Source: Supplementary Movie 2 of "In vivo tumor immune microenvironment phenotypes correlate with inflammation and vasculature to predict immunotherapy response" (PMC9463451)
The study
The authors image skin lesions of living patients (mainly basal cell carcinoma and melanoma) with non-invasive reflectance confocal microscopy, score immune-cell and blood-vessel features, and compare them with histology, gene expression and response to a topical immune therapy.

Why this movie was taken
It is an example of the dynamic vascular features the authors score and count inside vessels in patients. It shows a blood vessel with leukocytes in it. No dye or label is used: the grey image is backscattered light, so brighter means more reflective. The red arrow is an annotation pointing at a leukocyte. Single panel, one field of view; the clock runs from 0.00 to 12.00 s over 76 frames (about 0.16 s per frame). Scale bar 50 µm. The lesion type, body site and depth are not given for this movie, nor whether it was motion-stabilised; the hand-held probe and the tissue can move during recording.

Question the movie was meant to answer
Can individual leukocytes be followed inside a vessel in living human skin without labels, and how do they behave relative to the vessel wall?

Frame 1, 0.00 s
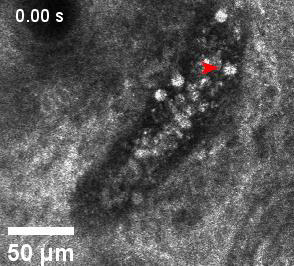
A small dermal blood vessel, roughly 40–50 µm across, runs obliquely through the collagen-rich skin, its plasma-filled lumen scattering little light and so standing out dark against the reflective matrix. Its width suggests a venule, though the lesion and depth are unknown. It fades at its lower end, probably because it leaves the thin optical section.

Several round, strongly reflective cells about 10 µm across fit leukocytes, whose granules and lobed nuclei backscatter light; label-free contrast cannot say whether they are neutrophils, monocytes or lymphocytes. The dimmer, mottled material filling the middle of the lumen is probably mostly red cells, perhaps clumped, with some leukocytes slightly out of focus.

In venules studied elsewhere, red cells tend to occupy the core and push leukocytes outward, where endothelial selectins catch them into slow rolling; chemokine-activated integrins can then arrest them before they crawl and exit. Inflamed endothelium displays more of these adhesion molecules.

Here two bright cells lie along one margin of the lumen and the arrowed cell lies near the opposite one, with the mottled material between them. That arrangement fits margination, but one still frame cannot separate adherent cells from passing ones. The coming seconds test whether each cell holds, rolls or is carried off while its neighbours flow.

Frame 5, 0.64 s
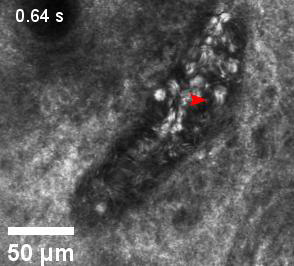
Blood keeps flowing while some leukocytes resist it, which is stronger evidence for adhesion than the first still. The core material is largely rebuilt every 0.16 s, too fast to follow individual cells, yet one bright cell on the margin opposite the arrowed one stays put while its neighbour creeps about 4–5 µm and dims. The surrounding collagen holds still, so tissue motion does not explain these differences.

The arrowed leukocyte holds for about 0.32 s, advances roughly 16 µm toward the faded end of the vessel by 0.48 s, then moves only about 4 µm more. This halt-and-skip suggests bonds, probably selectin tethers, breaking under shear and re-forming. It remains within about a cell's width of the lumen's edge throughout, much like the stationary cell opposite, so renewed contact with endothelium there is plausible; a collision with passing cells could also have knocked it loose.

Several round, leukocyte-sized bodies also appear in the core, which may therefore contain more leukocytes than I first suggested.

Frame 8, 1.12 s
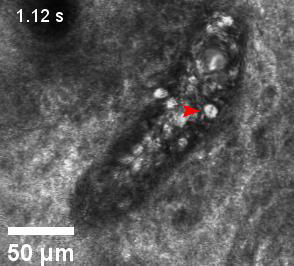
The arrowed leukocyte skips and holds a second time, strengthening the case for transient adhesion over free carriage in the blood. It jumps about 13 µm toward the faded end by 0.80 s, then stays within about 1 µm through 1.12 s while the core keeps changing around it. Averaged over the movie so far, it covers about 30 µm/s, between the mean rolling speeds measured in human oral mucosa, about 58 µm/s in healthy and 11 µm/s in inflamed tissue (PMC10587353). Tethers probably fail under shear and new ones form ahead. It now lies closely against the lumen's edge, so the hold fits contact with that wall; collisions could still have prompted the jump.

The cell on the opposite margin holds within about 1 µm, even as a second body presses against its lumen side at 0.96 s and has parted from it by 1.12 s. That fits firmer, perhaps integrin-mediated, adhesion. A neighbour, possibly the earlier creeping cell, shifts about 9 µm between those frames, so adhesion strength appears to vary between cells.

A round body nearly 20 µm across appears upstream at 1.12 s: perhaps a large or defocused leukocyte, or a cell cluster.

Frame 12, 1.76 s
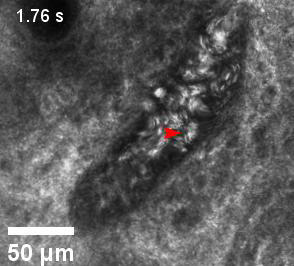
The arrowed leukocyte makes its longest near-pause so far and then apparently skips a third time. It slips only about 6 µm between 1.12 and 1.60 s (roughly 12 µm/s). By 1.76 s a mottled body lies about 17 µm further toward the faded end. If that is the same cell, its speed briefly reached about 100 µm/s; the loss of its crisp outline leaves its identity tentative. The skip coincides with a crowd of core cells arriving alongside, so collisions or added drag may have helped break its tethers.

The cell on the opposite margin stays within about 1 µm despite that traffic, so its hold outlasts its neighbours', though nothing shows which adhesion molecules are responsible. Its creeping neighbour cannot be followed reliably after 1.28 s.

The large round body from 1.12 s is replaced by radial streaks at 1.28 s and gone by 1.44 s, which favours a passing cluster, possibly including red cells, over an adherent leukocyte.

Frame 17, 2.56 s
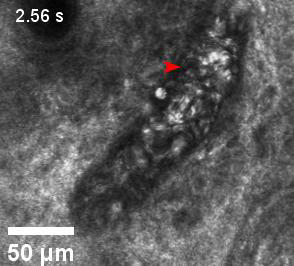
Adhesion now divides the leukocytes most clearly on the margin opposite the originally arrowed cell: one cell there stays within about 1 µm while the core is rebuilt between frames. It has held for nearly 2.6 s, which fits temporary arrest, perhaps helped by activated integrins. It is too early to call this firm adhesion; work on human skin venules required at least 30 s without movement (PMC3414823). It keeps a round outline, so there is no sign yet of the spreading or crawling that precedes exit in other venules.

The originally arrowed leukocyte is lost. A body at its last tentative position is still there at 1.92 s, though elongated, then cannot be separated from the core by 2.08 s. A second, dimmer round body appears against the same wall at 1.92 s, about 5 µm from where the arrowed cell had paused at 1.60 s, and holds within about 2 µm to 2.08 s. It may be another leukocyte tethering at the same place, or the arrowed cell returning to focus, so the third skip remains unconfirmed.

By 2.56 s several leukocyte-sized bodies appear toward the faded end, probably carried through the focal plane.

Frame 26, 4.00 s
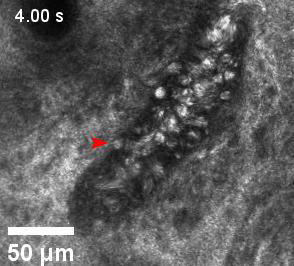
A single leukocyte now alternates wall holds with fast carriage by the stream. A new arrowed cell, about 9 µm across, appears upstream on the arrested cell's margin at 2.72 s and moves about 11 µm by 2.88 s. It then holds within 1 µm, slips about 8 µm by 3.20 s, and holds again to 3.36 s. It apparently lets go: a dim body lies about 31 µm on, just past the arrested cell, at 3.52 s, and the arrowed cell about 38 µm further downstream at 3.68 s. If these are one cell, it travelled at roughly 190–240 µm/s. That is well above mean rolling speeds in human mucosal venules, about 58 µm/s (PMC10587353), so release into near-wall flow fits better than rolling. It is then caught again, moving less than 2 µm from 3.68 to 4.00 s while dimming, perhaps because it is deeper. Such holds suggest weak, probably selectin-type, tethers broken by shear or jostling.

Its path takes it past the arrested leukocyte, which stays within about 1 µm and round, now for 4 s. By 3.84 s another, dimmer cell pauses within about 5 µm of where the arrowed one first held. That hints at a locally adhesive endothelial patch, though sheltered flow there could do the same.

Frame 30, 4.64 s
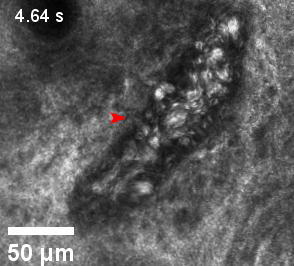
Leukocytes keep catching and slipping along both walls, while the arrested cell acts as a fixed obstacle. It has now held its place for 4.6 s, but its round outline begins to taper on the upstream side by 4.48 s, which suggests drag pulling on a cell anchored from behind; a change in its shape or tilt could look the same. A dimmer cell about 20 µm upstream on its margin also holds from 4.00 to 4.48 s. It then disappears, and by 4.64 s a similar body touches the arrested cell, about 15 µm downstream. If that is the same leukocyte, it slipped at roughly 95 µm/s; whether it is captured there, by its neighbour or the endothelium, needs later frames.

On the opposite margin, farther downstream, another leukocyte stays nearly still from 4.16 to 4.48 s, then moves about 7 µm downstream. This repeats the hold-and-slip pattern expected of short-lived, probably selectin, tethers, and shows that such contact is not confined to one wall.

The arrowed leukocyte may shift about 7 µm into the lumen by 4.16 s, then is lost in the core, so release or masking are both possible.

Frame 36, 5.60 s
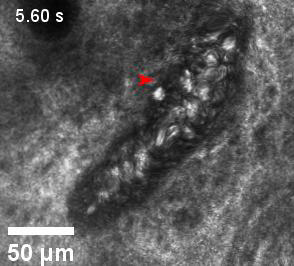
The arrested leukocyte outlasts its latest contact but changes shape. The dimmer body resting against it at 4.64 s is gone by 4.80 s, so touching does not necessarily capture another cell, though that overlap could also have been chance in the optical section. The arrested cell itself becomes teardrop-shaped, its point facing upstream, from 4.80 to about 5.3 s, and its profile is about a quarter larger than at 3–4 s. Its centre still moves only about 1–2 µm, now for 5.6 s in all, even as a cluster roughly 20 µm across passes at 5.12–5.28 s. This fits a cell stretched by flow against anchorage at its rear; in flow chambers, rolling neutrophils at high shear trail membrane tethers behind them (PMC4928115). No tether is resolved here, and the cell is not flattening to crawl.

On the opposite wall, the downstream leukocyte repeats its stop-and-go: it slips about 5 µm by 4.80 s, jumps about 14 µm by 4.96 s (nearly 90 µm/s), then almost stops until 5.12 s. It is lost by 5.28 s, through release or a change of depth. Far upstream on that wall, another bright cell creeps about 4 µm from 5.28 to 5.60 s, consistent with slow rolling.

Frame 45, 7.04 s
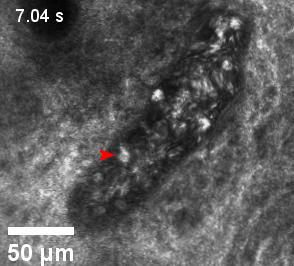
A second leukocyte repeats the hold-and-slip route along the arrested cell's wall, then passes it. Dim at 5.76 s and about 20 µm upstream, close to where another cell held near 4 s, it creeps only about 3 µm by 6.24 s. By 6.40 s it has advanced roughly 8 µm to rest against the arrested leukocyte, and stays there to 6.72 s while the core is rebuilt around it. At 6.88 s a similar cell lies beyond the arrested one, about 22 µm on, and at 7.04 s about 39 µm further downstream on the same wall. If these are one cell, it left at about 140, then 240 µm/s, suggesting carriage by near-wall flow rather than rolling. Contact lasts at least 0.32 s, but again does not become capture.

Reuse of this stretch strengthens the idea of a locally adhesive patch, though slower flow sheltered by the arrested cell could also explain it. That cell shifts only 1–2 µm, its anchorage now 7 s long.

On the opposite wall the reverse happens: a bright leukocyte moves about 19 µm by 6.56 s and 13 µm by 6.72 s, then only 1–2 µm per frame to 7.04 s, as expected of a cell being slowed by new tethers.

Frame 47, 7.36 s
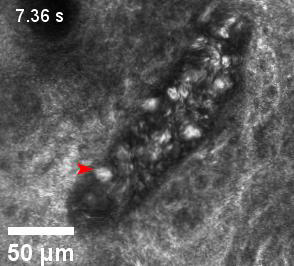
The arrested leukocyte now appears to yield, so its anchorage was long-lived but temporary. By 7.20 s it has shifted about 2 µm, smaller and drawn out obliquely; by 7.36 s it lies about 6 µm further downstream while the nearby collagen stays put. The distorted intermediate suggests one cell peeling away as bonds fail, perhaps helped by the bright cells arriving just upstream. A newcomer replacing it between frames is also possible, and one step cannot separate slow rolling from full release.

Two other leukocytes do the reverse. The arrowed cell travels about 21 µm by 7.20 s (roughly 130 µm/s), then shifts only about 1 µm by 7.36 s, near the wall toward the faded end. On the opposite wall, the cell that had been holding to 7.04 s skips about 10 µm by 7.20 s, then moves about 2 µm. Because the cells stop and start at different moments, a shared flow pulse or tissue motion explains them poorly; separate, probably selectin-type, tethers fit better.

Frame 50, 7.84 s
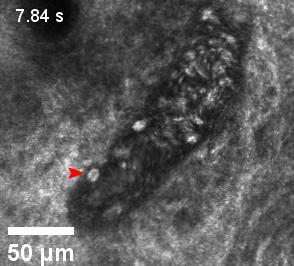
Several leukocytes are now probably rolling along the endothelium, each at its own pace, while the core is rebuilt in every frame. If the long-arrested cell was not replaced by a newcomer, it has moved from holding to stop-and-go travel: about 14 µm by 7.52 s (near 85 µm/s), 1 µm or less by 7.68 s, then about 4 µm. It stays against its wall and is compact again at the end, which fits partial loss of firm bonds with brief tethers re-forming, rather than release into the stream.

The arrowed leukocyte, farther downstream on that wall, slips about 2 µm, then 6 µm, and barely moves by 7.84 s. It hugs the lumen's edge as the wall curves outward; nothing shows it crossing. Near the opposite wall, another leukocyte creeps 2–3 µm per frame, about 13 µm/s overall, closer to steady slow rolling.

These mismatched steps again favour cell-by-cell, probably selectin-mediated, adhesion over a shared flow pulse. By 7.84 s fewer large bright bodies occupy the core, so a leukocyte-rich group has probably passed.

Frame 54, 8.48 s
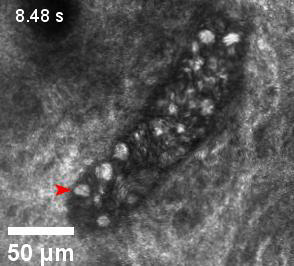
Leukocytes now form a loose procession along the wall where the long-arrested cell once held, alternating holds with short slips as expected of repeated tethering. The long-arrested cell, if still the same one, jumps about 20 µm by 8.00 s (near 120 µm/s), then moves only about 3 µm through 8.48 s, so it has been recaptured.

A second leukocyte appears dimly just downstream of it by 8.16 s, brightens with little movement by 8.32 s, then slips about 11 µm. The arrowed cell, ahead of both, holds within about 2 µm until 8.16 s, elongates while slipping about 4 µm, then steps about 9 µm and rounds up. That stretch could be shear on a tethered cell or scan distortion.

Another leukocyte near the faded end advances about 14 µm in all, in uneven steps. All three downstream cells step most after 8.32 s, so a local rise in flow may add to individual tether failure.

Far upstream, a bright leukocyte slows to about 1 µm per frame after 8.16 s and a second arrives beside it, so the leukocyte traffic I thought had passed is renewed.

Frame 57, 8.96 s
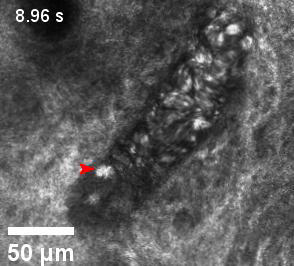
Leukocyte holds are ending along much of the vessel while one cell stays put. The second leukocyte in the procession, now arrowed, keeps within about 1 µm from 8.48 to 8.96 s after its earlier 11 µm step, so it has been recaptured. Its bonds may be strengthening, but 0.48 s cannot distinguish a stable tether from arrest.

The previously arrowed cell ahead of it slips about 5 µm and dims by 8.64 s, then disappears. The long-arrested candidate holds and dims over that step, then can no longer be identified. Release or a change of depth would fit both; there is no evidence of exit through the wall.

On the opposite wall, another leukocyte creeps only 1–2 µm per frame from 8.64 to 8.96 s, consistent with slow rolling beside moving blood. Far upstream, both bright leukocytes vanish after 8.48 s, so the slowing there was brief. A dense, reflective crowd fills the upstream lumen by 8.96 s, probably mixed leukocytes and red cells; its arrival may test the new hold.

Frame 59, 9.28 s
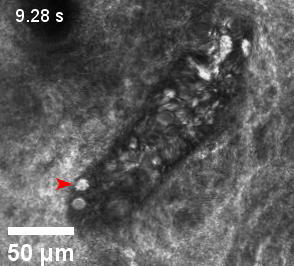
The arrowed leukocyte's hold was only a transient tether, not firm arrest. It jumps about 16 µm downstream along its wall by 9.12 s (near 100 µm/s), then slows to about 5 µm in the next interval and stays compact. The dense crowd is moving down the lumen over the same interval, so added drag or collisions may have broken its bonds, though one coincidence cannot show this.

A second leukocyte, dim and about 20 µm ahead at 8.96 s, holds within about 2 µm until 9.12 s, then slips about 10 µm and comes into sharp, round focus. It may be the earlier arrowed cell returning to the focal plane. One cell steps while the other holds, then the first slows as the second steps, which favours independent tethers over a shared flow pulse.

Far upstream on the opposite wall, a bright leukocyte creeps about 1 µm, then 3 µm, consistent with slow, probably selectin-mediated, rolling while the core beside it is rebuilt each frame.

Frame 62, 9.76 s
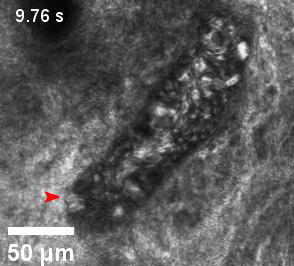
Two leukocytes near the faded end are recaptured together, but only one loses its hold. From 9.28 to 9.60 s the arrowed cell and the one ahead of it each stay within about 1–2 µm while the core is rebuilt every frame, so the wall, not the stream, sets their position. Over the same time the leading cell brightens and its texture sharpens, probably as it moves into focus.

By 9.76 s the arrowed cell is gone from its place, through release or a change of depth. A streaked body remains within about 5 µm of the leading cell's position, which fits that cell still held and distorted by movement during the scan, although the arrowed cell slipping down to replace it cannot be excluded. One neighbour lost and the other apparently retained favours tethers that fail cell by cell, with arriving core cells perhaps adding load.

Far upstream on the opposite wall, the bright leukocyte holds within about 1–2 µm to 9.60 s, then advances 2–3 µm. Averaging about 7 µm/s, it still fits slow, probably selectin-mediated, rolling.

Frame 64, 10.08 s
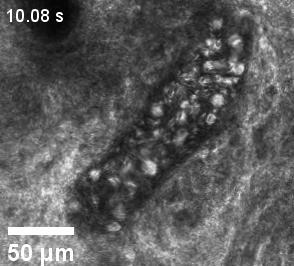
The leukocyte far upstream on the wall opposite the procession alternates travel and capture: if it is one cell, it leaves its slow roll, jumps about 14 µm by 9.92 s (nearly 90 µm/s), then moves 1 µm or less by 10.08 s while neighbours stream past. That fits a failed tether quickly replaced, probably by selectins.

On the procession's wall, a bright body midway along the vessel stays within about 2 µm and becomes round by 10.08 s, perhaps a newly caught leukocyte. At the faded end, the body at the leading cell's place keeps within a few micrometres and dims through 10.08 s, so that cell probably remains held but drifts out of focus. Across the lumen from it, near the vessel's very end, another leukocyte moves only about 2 µm by 9.92 s, then skips about 11 µm downstream.

By 10.08 s many discrete, leukocyte-sized bodies are spread across the lumen, so the arriving crowd was probably leukocyte-rich. Their crisp outlines could reflect briefly slower flow, though most cannot be matched between frames and a changed depth would also fit.

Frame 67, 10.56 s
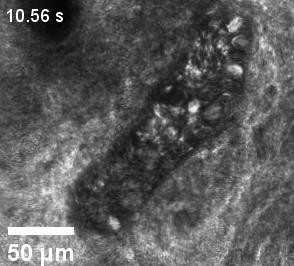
The leukocyte far upstream, on the wall opposite the procession, has been recaptured rather than merely paused. After its 14 µm jump it shifts no more than about 2 µm per frame and stays beside the wall through 10.56 s, while the core is rebuilt around it. Holding for about 0.64 s amid dense traffic suggests several selectin bonds, perhaps strengthened by integrins, though it is far too brief to call firm arrest.

The leukocyte I thought newly caught midway along the procession's wall is gone by 10.24 s, so that contact was transient. A larger bright cluster briefly lies about 10 µm further into the lumen.

At the faded end, the procession's leading cell fades at its place and is no longer distinguishable by 10.56 s. The leukocyte across the lumen from it, some 30 µm away, holds within about 1 µm to 10.24 s. Two touching bodies lie about 10 µm from that site at 10.40 s, and one lies about 3 µm upstream of the original site at 10.56 s, so replacement by a newcomer is likely.

A round leukocyte in mid-lumen keeps within about 1 µm from 10.40 to 10.56 s, perhaps touching endothelium out of plane; a coincidental replacement is possible. Downstream, bright cells thin out, suggesting the leukocyte-rich group arrives in bursts.

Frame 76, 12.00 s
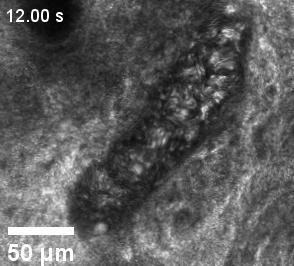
The leukocyte far upstream, on the wall opposite the procession, goes from holding back to slow rolling, so its tethers probably did not mature into firm arrest. It keeps within about 3 µm to 11.04 s, roughly 1.1 s near one place, then creeps about 6–7 µm by 11.52 s (near 13 µm/s) and is lost in a dense, clumped crowd by 12.00 s. Slow-rolling leukocytes in inflamed human oral mucosa averaged a similar 11 µm/s (PMC10587353), though one cell cannot show that this vessel is inflamed.

At the vessel's end, across from where the procession led, a second body arrives beside the held cell's upstream side by 10.88 s and touches it at 11.04 s. Both are still there at 11.20 s, the first smaller and shifted downstream; by 11.36 s only the newcomer remains, so one leukocyte has replaced another. The newcomer slips about 2 µm by 11.52 s, then about 11 µm by 11.84 s, and about 1 µm by 12.00 s: more stop-and-go contact. The mid-lumen leukocyte is gone by 10.88 s, so its pause was brief or coincidental.

Multicellular-looking clusters fill the lumen at the end, with plasma gaps between them. Overall, individual leukocytes can be followed without labels while near the wall, alternating holds and slips; none visibly exits.

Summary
Leukocytes in this dermal vessel, probably a venule, exchange carriage in the blood for temporary contact with the endothelium. The core is largely rebuilt between frames about 0.16 s apart, while cells near the wall lag or stop. One leukocyte held within about 2–3 µm from 0.00 to about 7.2 s as neighbours and clusters passed. It was round at first, then tapered upstream from about 4.5 s, yielded by 7.36 s and apparently moved on in stops and starts, unless a newcomer replaced it. Others alternated holds with slips of roughly 5–20 µm (0.32–1.12, 2.72–3.36, 4.16–5.12 and 7.2–9.6 s), and some crept at about 7–13 µm/s (7.36–7.84, 9.28–9.76 and 11.04–11.52 s). Between holds, two apparent runs reached about 140–240 µm/s (3.36–3.68 and 6.72–7.04 s), faster than mean rolling and probably carriage near the wall. In other venules, selectins mediate rolling and activated integrins mediate arrest; both may act here, but neither is visible. Dense, probably leukocyte-rich groups arrived in bursts, notably near 9–10 s and at the end. No leukocyte visibly flattened to crawl or crossed the wall.

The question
Partly, with a clear yes for leukocytes near the wall. The long-held cell can be followed for about 7 s without labels (0.00, 2.56 s), one on the opposite wall from about 6.4 to 8.0 s, and neighbours over shorter runs (8.48–9.60 s). They hold, slip or creep beside the wall while the core moves and the collagen stays still, which supports adhesive interaction over tissue motion. The adhesion seen is temporary: even the 7 s hold falls short of the 30 s used to define adherence in human skin venules (PMC3414823). Creeping speeds resemble slow rolling in inflamed human oral mucosa, about 11 µm/s (PMC10587353), but do not prove inflammation here. Core cells usually cannot be matched between frames, and many wall cells are lost through release, masking or a change of depth, so several identities, especially across large jumps, are tentative. Leukocyte type, adhesion molecules and exit cannot be determined from this movie.

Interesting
First, several leukocytes paused about 20 µm upstream of the long-held cell or briefly rested against it (about 2.9–3.4, 3.8–4.6 and 5.8–6.7 s), and each left without being captured. The endothelium there may be locally adhesive, or the held cell may shelter slower flow. Confidence is low to moderate. Longer recordings mapping stop sites, followed by E-selectin and ICAM-1 staining of a registered biopsy, would test this.

Second, the long-held cell became teardrop-shaped, pointing upstream, about 2.5 s before it yielded. Flow may have been stretching a cell anchored at its rear, as rolling neutrophils trail membrane tethers in flow chambers (PMC4928115), or the cell may have changed shape or tilt. Confidence is moderate that it changed shape and yielded, and low for the cause. Faster volumetric imaging could exclude replacement; flow-chamber assays with integrin or selectin blockade could test mechanism.

Third, at 9.28 s two neighbouring leukocytes differ, one bright and granular, the other dimmer and smooth, but by 9.60 s the dimmer one has brightened and gained texture. Depth therefore probably explains much of the difference, and reflectance in one plane is a weak guide to leukocyte type. Confidence is moderate. Focus stacks of sorted blood leukocytes under the same microscope would tell.

